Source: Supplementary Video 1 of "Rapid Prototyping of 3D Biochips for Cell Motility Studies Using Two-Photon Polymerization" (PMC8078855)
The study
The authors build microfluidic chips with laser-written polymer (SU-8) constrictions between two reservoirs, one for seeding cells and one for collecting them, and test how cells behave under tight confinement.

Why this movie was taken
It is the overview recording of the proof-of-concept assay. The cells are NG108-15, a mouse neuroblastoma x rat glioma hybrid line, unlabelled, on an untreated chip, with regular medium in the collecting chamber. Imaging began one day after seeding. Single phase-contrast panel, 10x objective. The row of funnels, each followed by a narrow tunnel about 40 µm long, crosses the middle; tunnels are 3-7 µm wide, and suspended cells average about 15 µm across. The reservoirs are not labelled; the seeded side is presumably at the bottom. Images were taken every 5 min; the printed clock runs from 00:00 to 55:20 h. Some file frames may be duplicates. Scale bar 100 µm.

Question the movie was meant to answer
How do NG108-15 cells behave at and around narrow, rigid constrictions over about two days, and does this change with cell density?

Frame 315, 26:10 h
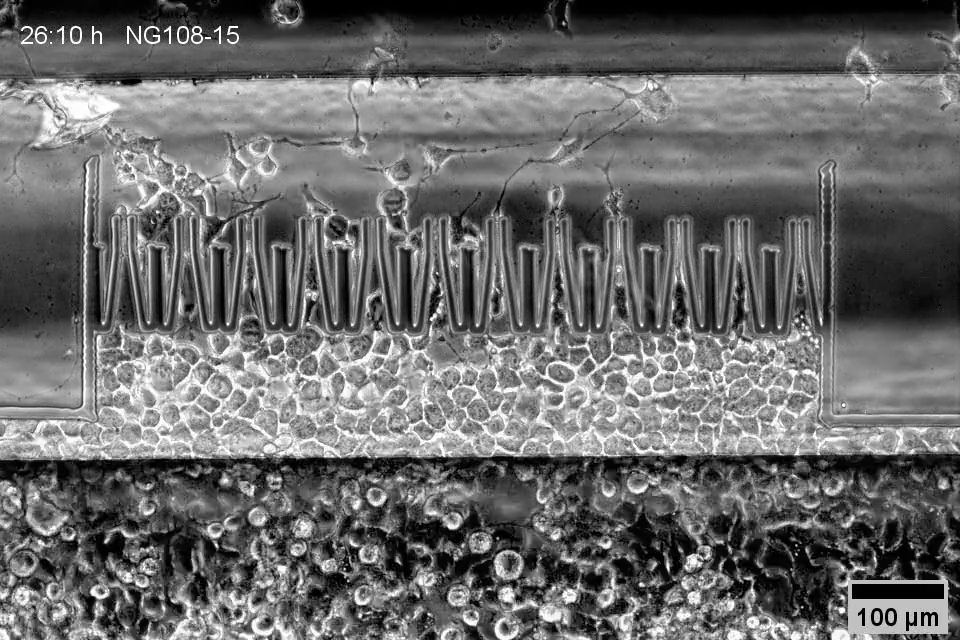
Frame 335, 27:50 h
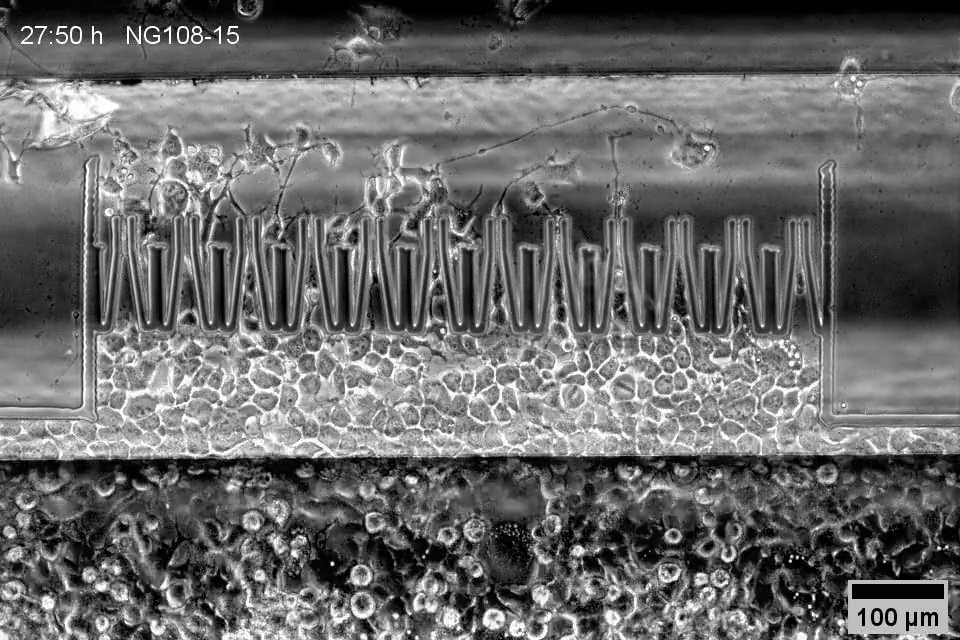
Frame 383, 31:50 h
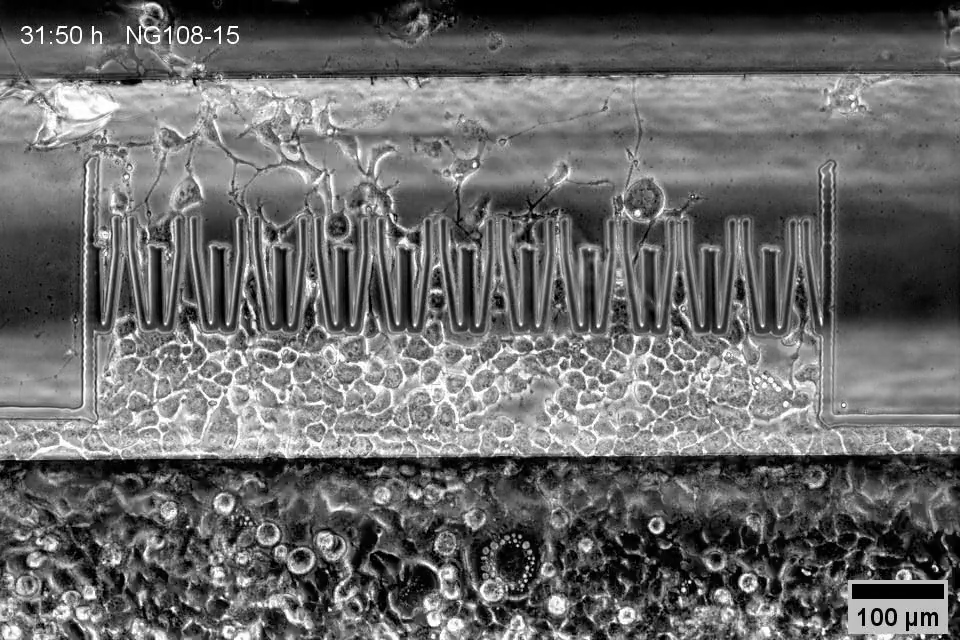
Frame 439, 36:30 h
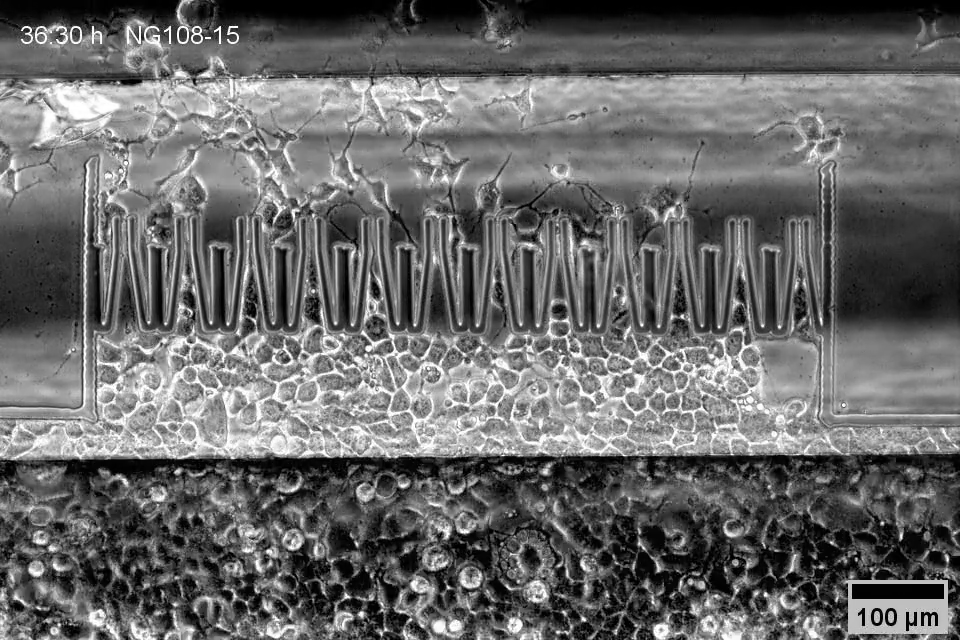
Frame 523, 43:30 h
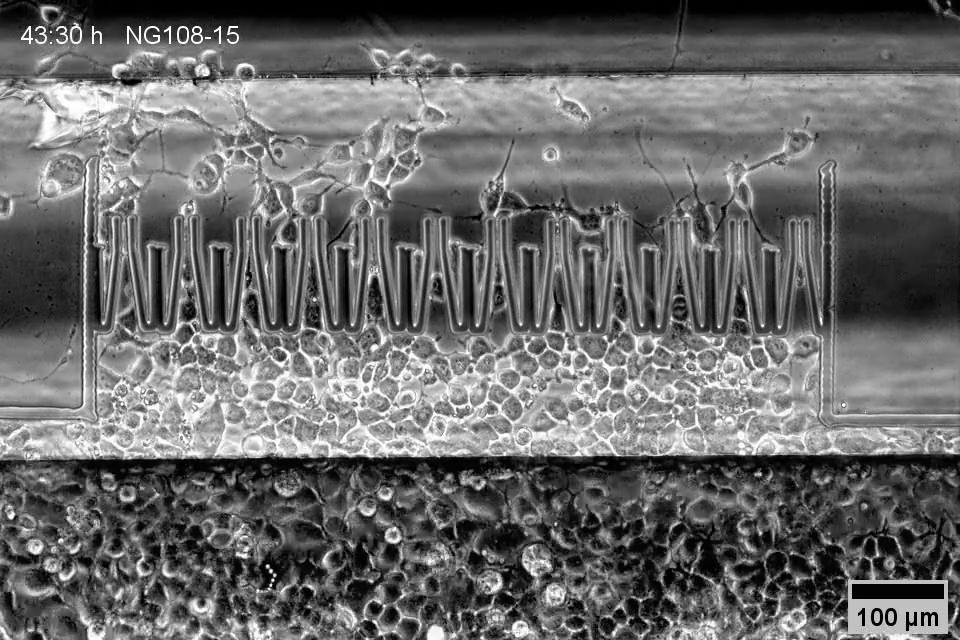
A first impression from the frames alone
A giant flat cell forms a peripheral ring of vesicles that enlarge into radial, petal-like vacuoles over more than 10 h. Seen: a large granule-rimmed sphere becomes a wide flat patch between 26:50 and 27:00. Fine granules at 27:50-28:20 give way to a regular ring of larger clear vesicles at 30:00-31:50, radially elongated petals around a centre at 36:20-36:30, and fewer, larger compartments by 39:30-42:40. Fewer and larger compartments suggest fusion or swelling. Known: vacuoles enlarge this way when endosomes or macropinosomes fail to recycle (methuosis-like) or when PIKfyve is impaired, and microtubules can arrange organelles radially. Inference: this could be a slow, ordered vacuolation in one giant, perhaps polyploid, cell rather than ordinary lysis, because the cell keeps its outline and place for many hours. The background does not predict it.

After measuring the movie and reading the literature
Giant cell's vesicle ring swells into large vacuoles
In a crowded dish of nerve-tumour cells, one unusually large cell flattened and formed a ring of small bubbles part-way between its centre and its edge, which over about 15 hours gave way to a few large compartments before the cell rounded up again; three other places in the same movie showed only partial rings.

What cannot be settled comes first. The movie has no label, so the identity of the compartments, the cause of vacuolation, polyploidy and microtubule order are all untested. Single vesicles could not be tracked well enough to prove fusion.

The event itself is visible. In the crowded seeding reservoir a sphere about 33 µm across flattens within about ten minutes near 26:50-27:00, with specks visible at once. Over hours these form a ring of round vesicles around a dark centre, then petals, then a few thin-walled compartments, the largest about 22 µm. The stage does not move appreciably.

Two corrections follow. The ring is not at the cell's periphery: it lies about 24 µm from the centre, with the border at about 42 µm. And just after the stated window, at 42:40-43:30, the cell contracts into a vacuole-filled sphere, followed for about seven more hours without rupture.

How often? The full sequence occurs in one of four ring-like sites. The other three show partial rings, judged by eye, and some may be the same cell at different times. I therefore claim it for one cell only.

Swelling or fusion? In the best-counted sector the number fell from 26 to 19 while estimated volume about doubled by frame 395. This favours net fluid gain, with some fusion; a possible merger is seen at frames 369-375. Several measurements weaken this. The count rises again to 23. The whole-ring count rises rather than falls, through contamination. The last volume estimate collapses because large vacuoles are missed. Ring tightness beats the random minimum in only one of three frames, and diameters before frame 489 are erratic. The regular arrangement thus rests mainly on the images.

The source paper does not mention vacuoles in the passages searched, but shows them: in both cells of Figure 5A and in the cell of Video 3, in plain 2D culture. Constrictions are not needed. The nearest paper opened describes vacuoles that enlarge and fuse in detached epithelial cells; methuosis and PIKfyve inhibition give similar enlargement. What remains new is the ring layout and its time course in one untreated cell.

The best reading is ordinary spontaneous vacuolation in an unusually large cell, orderly in appearance. Dextran, LAMP1, lipid and DNA dyes, with more cells, would be needed to say more.

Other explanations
1. Methuosis-like death (about 12%). For: large lucent vacuoles in a glioma-derived line. Against: no rupture seen for about 7 h after rounding (1 cell, to frame 611). A second ring cell rounds at frames 81-83 and can be followed as a sphere only about 1 h, so it says little about survival. No inducer in the Methods passages read.

2. Enlargement of lysosomes or late endosomes through poor fission, as in PIKfyve deficiency (about 12% as main cause). For: fewer and larger. Against: nothing in the protocol passages inhibits it. The movie cannot separate it from macropinocytosis.

3. Lipid droplets (about 5%). For: early bodies are very bright. Against: late compartments are grey, thin-walled and deform against each other. No lipid dye.

4. Debris, small cells or an engulfed cell (about 3%). Against: common centre and joint contraction. Separate round cells do pass over it.

5. Optical artefact (under 2%). Against: negligible drift. Focus was not tested.

Separate question, why the cell is large: polyploidy or failed division is possible but untested; a weakly attached cell settling gives the same image. Flattening falls at a burst of local movement (frames 323-325). Medium was refilled every 12 h, but the bursts do not keep a 12 h rhythm, so the link is speculative.

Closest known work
Nearest opened: PMC11542918 (passages). Detached MCF-10A cells with disrupted actin form vacuoles that enlarge and fuse into one giant vacuole within about 24 h by a macropinocytosis-like route. Same: gradual enlargement over many hours. Differs: drug-treated suspension cells, one final vacuole, no ring in the passages read. Left as new: only the ring layout and its time course, in 1 untreated spread cell.

PMC4329815 (opened, passages): review of methuosis in glioblastoma and a similar phenotype in SH-SY5Y. Same: vesicles coalesce into lucent vacuoles. Differs: induced, ends in rupture.

PMC8610251 (opened, passages): PIKfyve inhibition gives fewer, larger lysosomes. Same: trend. Differs: acute drug, small organelles.

PMC12746712 (not opened; abstract): ATP triggers macropinocytosis in Neuro2a. Same: related murine neuroblastoma. Differs: needs a stimulus.

PMC7948989 (not opened; abstract): senescence-associated vacuoles from macropinocytosis. Differs: senescence not shown here.

PMC3118192 (not opened; abstract): drug-induced methuosis in glioblastoma.

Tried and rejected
Whole-ring blob counting was contaminated by overlying cells and borders; counts rose to 81 at frame 401, against a simple fall in number. The sector count misses large vacuoles after about frame 425. Neither blob number nor radial spread separates the ring cleanly from random places; 1 of 3 frames is below the null minimum. The polar kymograph shows drifting, apparently converging tracks, but centre error and occlusion prevent counting fusions. Rim diameters are erratic before frame 489 and may jump between vacuoles. Tracing the sphere back before about frame 293 was not continuous, so failed division could not be tested. Searches found no matching ring report, limited to openly licensed titles and abstracts.

